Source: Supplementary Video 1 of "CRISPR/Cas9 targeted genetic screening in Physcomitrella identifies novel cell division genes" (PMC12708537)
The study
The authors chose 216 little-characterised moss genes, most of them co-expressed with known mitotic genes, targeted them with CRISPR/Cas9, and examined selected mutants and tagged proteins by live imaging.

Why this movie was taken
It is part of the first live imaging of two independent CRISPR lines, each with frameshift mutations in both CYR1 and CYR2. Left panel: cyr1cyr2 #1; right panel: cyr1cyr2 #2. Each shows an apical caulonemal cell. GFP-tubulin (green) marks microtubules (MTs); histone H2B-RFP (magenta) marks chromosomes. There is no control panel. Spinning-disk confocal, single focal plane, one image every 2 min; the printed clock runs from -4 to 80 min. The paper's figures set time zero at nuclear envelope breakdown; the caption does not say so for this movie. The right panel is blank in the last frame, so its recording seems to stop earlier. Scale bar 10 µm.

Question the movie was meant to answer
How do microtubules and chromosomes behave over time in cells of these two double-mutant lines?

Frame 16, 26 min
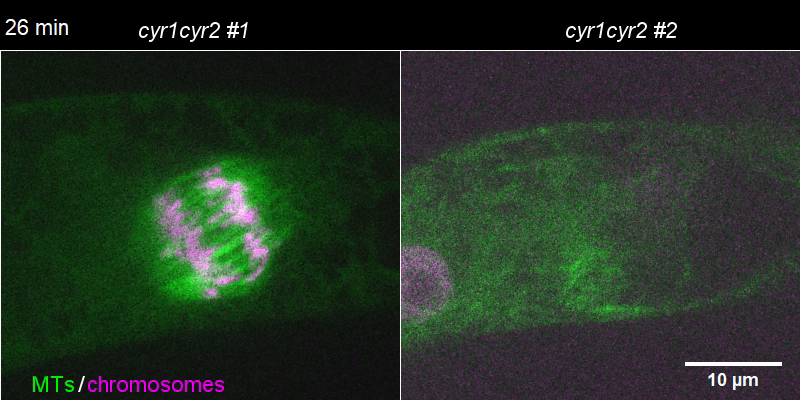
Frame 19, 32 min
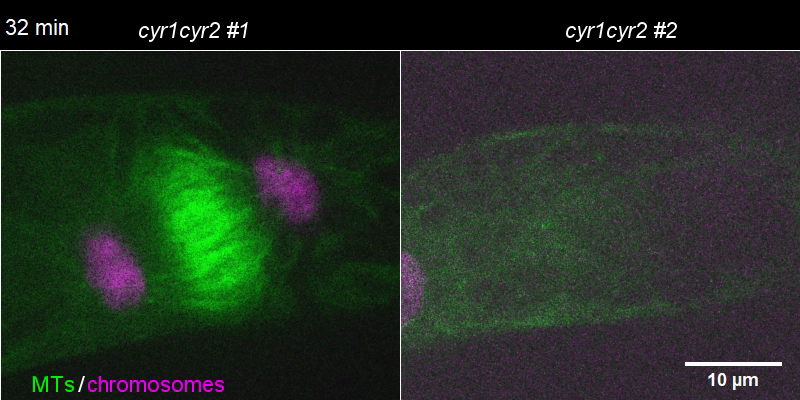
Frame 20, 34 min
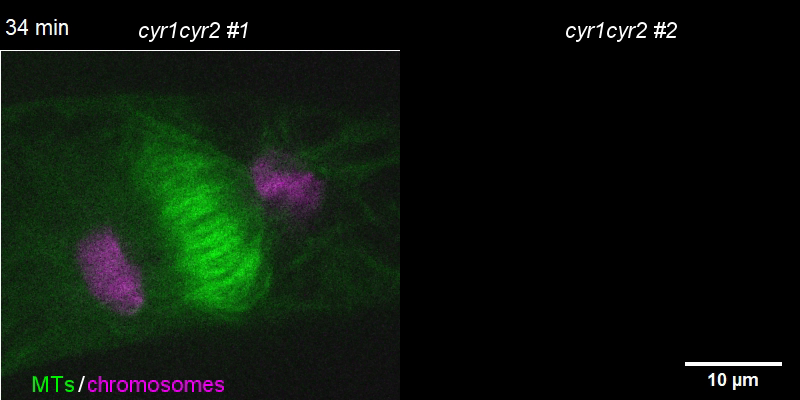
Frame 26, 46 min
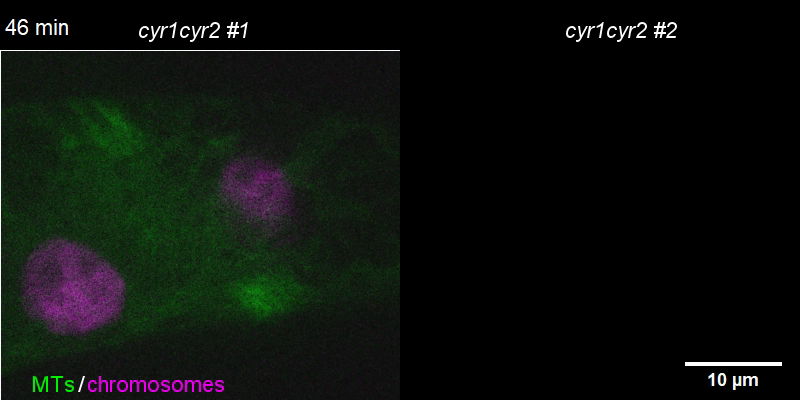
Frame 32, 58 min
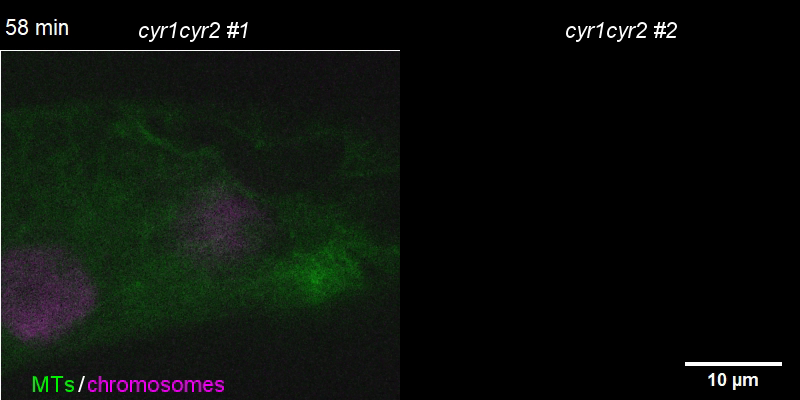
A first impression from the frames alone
Phragmoplast edges reach the walls, then slide in opposite directions along them instead of staying docked. Seen: by 38-40 min the array's centre clears and two tubulin-rich edges lie near opposite walls. One then moves toward the dense-cytoplasm (probably tipward) end and leaves the field by about 52 min. The other stays nearly fixed, so the line joining the edges tilts from roughly 25-30 degrees off transverse at 38 min to more than 50 degrees at 52 min. Known: guided phragmoplast edges normally dock and disassemble at one cortical site, and the companion control's edges barely shift. Inference: expansion to the cortex can occur without anchoring. The freed edges may run along the cortex, pulled or self-propelled, or the plate may be rotating toward a longitudinal septum rather than vanishing. The final position of the vacuole-side nucleus lies on its sister's side of a straight line between the edges, which argues against an intact straight septum but not against a curved one.

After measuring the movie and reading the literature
Ends of a failed phragmoplast drift apart
In one moss mutant cell that fails to divide, the two ends of the wall-building microtubule array reach opposite sides of the cell and then move about 14 and 10 micrometres in opposite directions along the walls, whereas in four other cells, followed for 8 to 18 minutes, they stayed within about 2 micrometres.

What cannot be decided comes first. This movie has one focal plane and no membrane marker, so the absence of a plate, the loss of anchoring and any specific role of CYR proteins are untested. The movement was measured in one cell.

Plant cells divide by building a plate outward inside a ring of microtubules, the phragmoplast, whose edges normally reach the side walls and fade there. In this cyr1cyr2 #1 cell both edges are at or near opposite walls by 38-42 min, but they do not stay. The upper one moves from 16.4 to 2.6 µm between 38 and 52 min and leaves the field. The lower one stays near 26 µm until 52 min, then moves the opposite way to about 36 µm by 64 min, growing faint. The joining line tilts from 26 to 56 degrees off transverse. The first reader's description is right but misses the second phase. Drift of at most about 3 µm, in one direction, cannot produce this.

In 0 of 4 measurable comparison cells did docked edges move more than about 2 µm. Those cells are three tagged lines and one adapted mutant, followed for 8-18 min, so ordinary behaviour is unlikely but thinly sampled. The line #2 panel cannot be scored.

One further measurement bears on mechanism. Phragmoplast microtubules should run across the plate. Here the upper bundle initially lies along the edge-to-edge line, about 90 degrees from the earlier phragmoplast body, and flattens toward the wall as it moves. That argues against an intact plate rotating rigidly and favours a disorganised remnant swept or remodelled along the cortex. The lower edge gave no usable direction, so the argument rests on one edge. The vacuole-side nucleus travels about 16 µm back and ends beside its sister, as expected without a restraining plate; a curved or helical plate is not excluded.

The authors present the movie as cytokinesis failure. The text passages read, Figures 2 and 3 and the supplement captions say nothing of edge movement; the Supplementary Figure 1 images could not be displayed. The nearest opened paper reports failed phragmoplasts and freely moving nuclei in the same moss cells after kinetochore RNAi. Only the edge movement and the turned bundle are left as new. Ten searches found no match, which is weak evidence, and rotating plates in guard mother cells, recalled but untested, may be a precedent.

Verdict: a real, apparently undescribed movement in 1 failing cell. It may simply be what any unfinished phragmoplast does. Z-stacks with FM4-64, more unadapted mutant cells and failing cells of another cause would decide.

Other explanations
1. An unanchored but real plate rotating toward longitudinal or helical (about 20%).
For: steady tilt from 26 to 56 degrees; opposite signs are what rotation predicts; a curved plate passing around the nucleus is not excluded.
Against: microtubules should stay across a rigidly rotating plate, but the upper bundle lies along it (lower edge not measurable); edges move at different times; nuclei end side by side.

2. Re-forming interphase or cortical network (about 12%; more likely for the lower patch after 54 min, which is faint and rises).
For: the upper bundle becomes wall-parallel.
Against: both patches are continuous in the kymographs from the phragmoplast edges.

3. Focus change through a warped ring (about 5%).
For: single plane; one nucleus dims.
Against: focus drift through a flat tilted ring moves both crossings the same way; the other nucleus stays in focus.

4. Drift, bleaching or display artefact (under 2%).
Against: a check shift 1-3 µm, one direction.

5. Ordinary behaviour of docked edges, undersampled here (about 5%).
For: only 4 comparison cells, none untagged wild type, windows 8-18 min; the Citrine cell's upper edge shifted 1.5 µm as its disc cleared (frames 16-17).
Against: CYR1-Citrine, frames 18-27: 24.3-25.3 and 36.9-38.0 µm; CYR2-Citrine, 16-23: 40.5-41.2 and 47.5-48.4; Citrine, 17-22: 35.8-36.9 and 29.5-30.2; adapted #2, 8-12: 16.8-18.0 and 19.3-20.1. The line #1 upper edge had moved 4.4 µm after 8 min and 14 µm after 14.

A separate question is whether any failing phragmoplast does this whatever the gene. That would leave the observation intact and remove the CYR link; it was not tested.

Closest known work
NEAREST OPENED: PMC6433463 (by keyword), kinetochore RNAi in the same moss cell type. Same: phragmoplast-like arrays form, cytokinesis fails, nuclei move 'without restraint of the cell plate'. Differs: caused by lagging chromosomes; plate absence shown with FM4-64; the passages read mention no edges travelling along walls (its movies were not seen). What is left as new is the opposite movement of the two edges and the turned upper bundle, in one cell; the failure itself is known.

PMC4171706 (opened by keyword): myosin VIII and actin guide the moss phragmoplast to the cortical site; misplacement is mild in apical protonemal cells. Differs: guidance before contact.

PMC9072379 (opened by keyword): TPX2 mutant spindle moves basally over 5 µm, actin-dependently. Differs: metaphase, whole spindle, one direction.

PMC11234383 (keyword search returned only methods and references; abstract read): TAN1 recruited at aberrant maize fusion sites.

PMC9614452, PMC7866812: abstracts only. PMC10118269: not in collection.

From memory, untested: cell-plate rotation in guard mother cells may be a precedent for edges shifting along walls; the search did not retrieve it.

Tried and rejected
- Percentile patch detection locked onto the frame border after 50 min; replaced by gated tracking and kymographs.
- Half-maximum wall fitting was unstable at several columns; the outline-shift fit only bounds drift to a few µm.
- Discarded tracks: Video 2 right upper (values fall from 5.3 to 0.1 µm as the tracker pins to the panel border; by eye in a check the patch stays); Video 2 left after frame 12 (tracks leave the docked patches as a secondary phragmoplast forms); CYR1-Citrine after frame 27 (signal fading, lower track wanders to 31 µm).
- Lower-edge fibre direction: low coherence, not used.
- Line #2 of Video 1 could not be scored.
- 'Both edges slide together from 38 min' is rejected: the lower one waits until about 52 min.
- Not run: measurement of LACH RNAi cells (Video 4) as failing cells of another cause.

